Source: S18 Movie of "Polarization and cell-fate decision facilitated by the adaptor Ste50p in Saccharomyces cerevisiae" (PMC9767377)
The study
The authors treat Saccharomyces cerevisiae cells with mating pheromone (α-factor) and follow single cells by time-lapse microscopy, asking where Ste50p is, how much of it there is, and how this relates to cell shape. Responding cells can grow a mating projection called a shmoo.

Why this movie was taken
It is one of a set of example movies of individual cells or mother/daughter pairs, collected to sort the range of responses in one treated population. The paper describes ste50Δ bar1Δ cells carrying Ste50p-GFP on a low-copy plasmid under its natural promoter, treated with 2 µM α-factor. Left panel: GFP fluorescence (green, Ste50p; brighter means more protein). Right panel: DIC of the same field, showing cell outline. There are 49 frames; the paper states 10 min intervals and about 8 h for this experiment, which fits, but no clock or scale bar is visible in the frames.

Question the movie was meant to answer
What happens to the cell's shape during pheromone exposure, and what do the level and distribution of Ste50p-GFP do over the same time?

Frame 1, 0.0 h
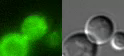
The pheromone pathway in these yeast is about to be probed through its adaptor, Ste50p. From other work, α-factor binds the receptor Ste2p and frees Gβγ, which recruits the Ste5p scaffold and the kinase Ste20p to the membrane. Ste50p binds the MAPKKK Ste11p and, through its Ras-association domain, Cdc42p, helping Ste20p activate Ste11p. The cascade then runs through Ste7p to Fus3p and Kss1p, driving mating genes, G1 arrest via Far1p, and polarised growth into a shmoo. Without the protease Bar1p, cells cannot readily degrade α-factor, so the stimulus should persist. Because chromosomal STE50 is deleted, the tagged copy is the cell's only Ste50p; plasmid copy number may add cell-to-cell variation.

At this first time point, the central cell is round, with no bud or projection, so growth is not visibly polarised. It touches a larger cell, possibly its mother; the lens-shaped zone between them is probably where their rounded edges overlap. Ste50p-GFP fills both cells diffusely, without a clear cortical patch, consistent with a mainly cytosolic pool. The larger cell's dimmer interior probably marks a vacuole that excludes the protein. A smaller neighbour is much fainter, suggesting less Ste50p, though its small size and focus also reduce signal.

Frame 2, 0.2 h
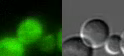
The central cell has not visibly changed shape in these first 10 minutes. It is still round, unbudded and about the same diameter, and the whole group has moved together in the field. That does not mean the pathway is silent: in other work, Fus3p and Kss1p are activated within minutes of α-factor binding, whereas a projection usually takes an hour or more because the cell must induce genes, gather Cdc42p and actin at one site, and deliver new wall there. The unbudded shape fits G1, but cannot show whether Far1p has already imposed arrest.

Ste50p-GFP remains diffuse in the central cell, at roughly the same level and with no cortical patch. The larger partner's signal now looks uneven, probably reflecting vacuole position or focus rather than recruitment. The small neighbour stays much fainter, and part of another, brighter cell has come into view beside it, which supports real cell-to-cell variation in Ste50p, perhaps from plasmid copy number.

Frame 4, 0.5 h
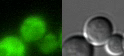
The central cell is still in the lag before any visible polarised growth: half an hour in, it remains round and unbudded, with no flattening or bulge to mark a projection site. Receptor signalling is probably already driving transcription of mating genes, but shape cannot report that yet.

The lens-shaped zone against the larger partner has narrowed as the two cells shifted apart slightly. This supports the earlier reading of two overlapping rounded cells rather than an internal structure. If they are mother and daughter, they have probably finished cytokinesis, though remnants of septal wall could still hold them together.

Ste50p-GFP stays mainly cytosolic. The central cell's signal leans a little toward the side away from its partner, but as a broad gradient without a cortical cap, so organelle position or cell tilt explains it as well as early polarisation. The small neighbour looks somewhat brighter; it may be accumulating Ste50p as it grows, or it may have moved into better focus.

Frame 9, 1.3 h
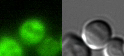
The central cell is reorganising its interior while its outline stays round and unbudded, so 80 minutes in there is still no visible projection. A Ste50p-GFP-poor area appears near its centre at about 0.8 h, becomes a clear round hollow by 1.2 h, and is now a slanting band that matches a band in DIC. This is most likely a vacuole enlarging, fusing or rotating into the focal plane; vacuoles exclude cytosolic protein.

Ste50p-GFP therefore looks concentrated around the hollow, and the bright area on the side away from the larger partner is probably cytoplasm squeezed beside the vacuole, not a cortical cap. The earlier lean toward that side strengthened briefly, then evened out, which weakens the case for early polarisation. Total Ste50p has not clearly risen.

The larger partner's outline has become more angular, perhaps the start of polarised growth, though tilt could do this. The small neighbour looks broader but still dim, suggesting growth or a focus change.

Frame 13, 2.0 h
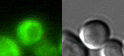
The central cell is still moving its large vacuole around, and at two hours it has no clear projection. The slanting band has resolved into a round Ste50p-GFP-poor compartment, and at 1.8 h DIC shows a smooth disc in the same place, which strengthens the vacuole reading. The compartment then settles toward the side away from the larger partner.

The Ste50p-rich cytoplasm shifts as the vacuole does. It is brightest on the far side at 1.5 h, around the lower half at 1.7 h, and in a broad crescent on the partner-facing flank by 2.0 h. A polarity site can also wander in uniform pheromone, but this zone is wide and fits the space the vacuole leaves, so displaced cytosol is more likely than recruitment by Cdc42p. The crescent is probably brighter in part because the cytoplasm is thicker there. Yet the whole cell's Ste50p-GFP signal also climbs, by roughly a seventh since 1.3 h, while the larger partner's does not, so a modest gain in Ste50p is possible; a focus change is the main alternative.

The outline has a faint shoulder beside the crescent, too slight to call polarised growth. The small neighbour stays dim.

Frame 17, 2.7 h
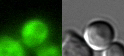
The central cell is still unbudded after 2.7 h, longer than a typical division cycle in rich medium. This fits Far1p-imposed G1 arrest, although slow growth or a daughter's long G1 could also explain it. It has widened by only about 6% since the start. The shoulder and flattened face toward the larger partner persist without extending, so they look more like contact or packing than a growing projection.

The vacuole keeps moving: the Ste50p-GFP-poor hollow is central at 2.2 h, off-centre at 2.3 h and ringed again at 2.5 h. At 2.7 h it has faded to a dim sector beside a sharp internal DIC boundary, probably because the vacuole has turned or changed focal level. The partner-facing crescent breaks up and partly returns with these moves, supporting displaced cytosol over stable recruitment to the cortex. The cell's Ste50p-GFP signal stays near its raised 2.0 h level.

The larger partner keeps the blunt corner it already had at 1.3 h, without extending it, so a facet turned into view explains it at least as well as polarised growth. The small neighbour brightens from 2.3 h onward, through Ste50p accumulation or better focus.

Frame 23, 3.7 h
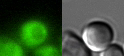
The central cell is still holding off polarised growth at 3.7 h: it remains unbudded and nearly round, with a blunt shoulder facing up past the larger partner but no projection. The pause fits continued G1 arrest better the longer it lasts, though slow growth is not excluded.

Ste50p-GFP lies in a broad patch beneath that shoulder from 2.7 to 3.0 h. It then forms a ring around a vacuole-like hollow at 3.2 h, splits into two bright zones at 3.3 h, regathers near the shoulder at 3.5 h and rings the hollow again by 3.7 h. Its inner edge follows the compartment, so displaced cytosol still explains it best. The repeated bias toward the shoulder leaves a weak polarity site possible, but no narrow cortical cap appears.

Total Ste50p shows no further rise. The small neighbour dims at 2.8 to 3.0 h but is back to its 2.7 h brightness by 3.7 h. Focus, or its position at the edge of the field, may explain the dip; the recovery keeps Ste50p accumulation possible.

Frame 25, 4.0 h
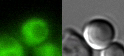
The central cell is still without outgrowth at 4.0 h: it stays unbudded, has widened by only about a tenth since the start, and its blunt shoulder beside the larger partner has not extended. With α-factor probably still present in this bar1Δ strain, the lack of outgrowth suggests that any pathway activity here has not yet produced a lasting polarity site, although DIC cannot show whether Cdc42p is clustering.

The vacuole-like compartment now sits against the side away from the partner. Ste50p-GFP has changed from a ring at 3.7 h to a broad crescent on the partner-facing flank by 3.8 h, and at 4.0 h that crescent continues along the shoulder and top. Its return to this flank keeps a weak polarity bias possible, but its width and its fit around the hollow still favour displaced cytosol. The cell's mean signal drops by about an eighth in these 20 minutes while the small neighbour's holds steady, so uniform bleaching alone does not explain it; a larger vacuole in the focal plane probably contributes.

In the larger partner, Ste50p-GFP becomes uneven, with a brighter band deeper in the cell at 4.0 h, probably cytoplasm redistributed around its own vacuole or a focus shift.

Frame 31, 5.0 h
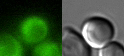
The central cell's cytoplasm is now returning more consistently to one side, but the cell still has no projection after five hours. Ste50p-GFP lies on the partner-facing flank until 4.3 h, while the vacuole-like compartment on the opposite side has a sharp DIC edge. The protein then rings a more central hollow at 4.5 h, and from 4.7 to 5.0 h it gathers under the shoulder and top. A wedge of differently textured cytoplasm appears there in DIC, so vacuole displacement still explains the broad arc best.

The repeated return to the shoulder, now for three consecutive frames, modestly strengthens the case for a polarity site, perhaps with organelles and cytoplasm biased toward it. The outline is slightly more angular there at 5.0 h, too little to call outgrowth. The cell's mean Ste50p-GFP signal falls by nearly a tenth over this hour, so the arc is a redistribution rather than a gain.

The larger partner loses its bright interior band and dims by 4.8 h, through lower Ste50p, vacuole movement, focus or bleaching. The small neighbour looks broader, probably from growth.

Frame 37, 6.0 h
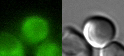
The central cell remains unbudded and without a projection at 6.0 h, and the slight angularity near its shoulder has not become outgrowth. Its Ste50p-GFP arc under the shoulder and top does not last either. The protein rings a central hollow at 5.2 h, lies along the partner-facing flank and lower side at 5.3 to 5.5 h, then spreads until it is nearly even by 6.0 h. This weakens the 5.0 h suggestion of a polarity site and again favours cytosol displaced by a moving vacuole. The late evenness probably means the vacuole has moved above or below focus, or has fragmented; DIC does not resolve which. Ste50p-GFP shows no rise, and its slightly lower peak brightness could reflect spreading or bleaching.

In the larger partner, DIC shows an oval compartment from 5.2 h, roughly where Ste50p-GFP is dim, with brighter cytoplasm deeper in the cell. A large vacuole therefore probably explains much of the dimming noted there earlier. Its blunt corner persists without clear extension.

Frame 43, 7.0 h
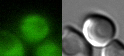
The central cell is still moving its vacuole and widening slowly rather than growing a projection, and at 7.0 h it remains unbudded. Its width is now about a sixth greater than at the start, although some blur adds to this. The hollow reappears at 6.2 h, with Ste50p-GFP in a broad arc along the partner-facing flank. This makes the even signal at 6.0 h more likely a vacuole out of focus than one that had fragmented. The protein then evens out again, with only a weak dim zone, while DIC resolves a curved internal boundary by 6.8 to 7.0 h. Probably the vacuole is still intact, with cytoplasm above or below it filling in the fluorescence.

The shoulder looks slightly more angular at 7.0 h, but similar angularity at 5.0 h did not extend, and no cortical Ste50p-GFP cap accompanies it. The signal falls by about a tenth over this hour in the central cell, and to a similar degree in both neighbours. Such a shared decline fits bleaching or a common focus change, though lower Ste50p in all three is possible.

In the larger partner, the compartment becomes smooth and round in DIC where Ste50p-GFP is dim, strengthening the vacuole reading there.

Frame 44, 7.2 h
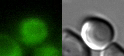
The central cell did not visibly change shape over these 10 minutes. It has drifted together with its neighbours but keeps its diameter, its blunt shoulder and its smooth, unbudded outline. The angularity at 7.0 h has not extended, so it again fails to become outgrowth. After more than seven hours, a sustained block to division still fits best, without a polarity site stable enough to build a shmoo.

Ste50p-GFP is now almost even across the cell, and the weak dim zone has nearly gone. The curved internal boundary persists in DIC along the flank facing the larger partner, so the vacuole is probably still there, with cytoplasm above or below it filling in the fluorescence. The protein forms no cortical cap, and its overall level has not clearly changed.

In the larger partner, the round compartment remains where Ste50p-GFP is dim. A small dark spot now appears inside its outline, perhaps a granule in or over the vacuole.

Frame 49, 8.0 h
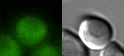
The central cell ends eight hours of α-factor exposure unbudded and without a shmoo, its blunt shoulder unextended, yet it has kept growing slowly. Its width is now nearly a fifth greater than at the start and its outline slightly oval, although blur and tilt may exaggerate this. In other work, bar1Δ cells held in α-factor keep gaining volume for 9 h, but more slowly than cells blocked in G1 by a Cdc28 mutation (PMC10130656). Slow widening without a bud therefore fits G1 arrest; slow growth or poor health could also explain it, and no reporter here shows pathway activity.

Ste50p-GFP leans weakly toward the partner-facing side at 7.7 to 7.8 h, then by 8.0 h is brightest on the opposite flank, beside a dim interior. DIC sharpens a curved internal boundary at the same time, so a shifting vacuole is again displacing cytosol. This late patch is broad, lasts one frame and has no clear bulge in DIC, so it is weak evidence for recruitment. Mean brightness falls by about a fifth from 7.2 h while the summed signal holds steady, as spreading over a larger or blurrier outline would produce.

In the larger partner, the dark spot changes position by 7.3 h and is gone by 7.5 h, as expected of a mobile granule, perhaps polyphosphate, drifting within the vacuole.

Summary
From other work, Ste50p links Cdc42p to the MAPKKK Ste11p, helping Ste20p start the cascade that arrests division through Far1p and polarises growth into a shmoo. Here the central cell is round and unbudded at 0.0 h and never buds or forms a projection. Its vacuole, or possibly its nucleus, moves repeatedly and leaves Ste50p-GFP as a split pattern (1.3 h), a ring (3.7 h), an almost even fill (6.0 h) and a weak flank patch (8.0 h).

The cell widens slowly throughout, by about a tenth at 4.0 h and nearly a fifth at 8.0 h, becoming slightly oval, although blur and tilt may contribute. In other work, bar1Δ cells arrested by α-factor also keep growing, at a reduced rate (PMC10130656), so slow growth without budding fits G1 arrest but does not prove it. The Ste50p-GFP signal follows a rise and fall. Mean brightness dips slightly by 0.5 h, peaks at 2.0 to 2.7 h about a tenth above the start, and declines from about 3.7 h to roughly 60% of the start. The summed signal ends only about a fifth below the start, so spreading over a larger, blurrier outline explains part of the fall; bleaching or less protein could explain the rest.

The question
The movie answers partly. For shape, the central cell clearly stays unbudded without a shmoo, as the 0.0, 3.7 and 8.0 h frames show; it enlarges modestly, and its blunt shoulder never extends. By contrast, a shmoo-forming cell in a companion movie is visibly tapered by 3 h. Ste50p-GFP remains mainly cytosolic. Its crescents and rings follow an internal compartment (1.3 and 3.7 h), and no narrow cortical cap lasts, so a weak or brief polarity site is not excluded. Its apparent level rises modestly early and falls late, but without bleaching and focus controls neither phase can be read directly as protein change. In a companion mother and daughter that also form no shmoo, the mother dims by about half over eight hours, so the late fall is not peculiar to this cell. The cell fits low late Ste50p accompanying failure to shmoo, but one cell cannot show that relationship or its cause.

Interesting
The small neighbour enlarges while its Ste50p-GFP rises by more than half from 0.5 to 4.0 h, passing the central cell as that cell begins to dim. Its signal then declines too, and the two are about equal by 8.0 h. It may be accumulating Ste50p as it grows; moderate confidence, because focus and its position at the edge of the field also change. Three-dimensional imaging with a second constitutive fluorophore would test this.

The Ste50p-poor compartment keeps moving for hours without outgrowth. It is probably the vacuole (fairly confident), perhaps moving because no stable polarity axis anchors the cell's interior (a guess). FM4-64 with a nuclear marker would identify it, and Bem1p or a Cdc42p-GTP reporter would show whether polarity wanders.

The central cell grows without budding or shmooing, perhaps because arrest and polarised growth need different signal strengths. Confidence is low. A Fus1 promoter reporter and Whi5p localisation, with untreated controls and integrated STE50-GFP, could separate arrest, weak signalling and poor health.

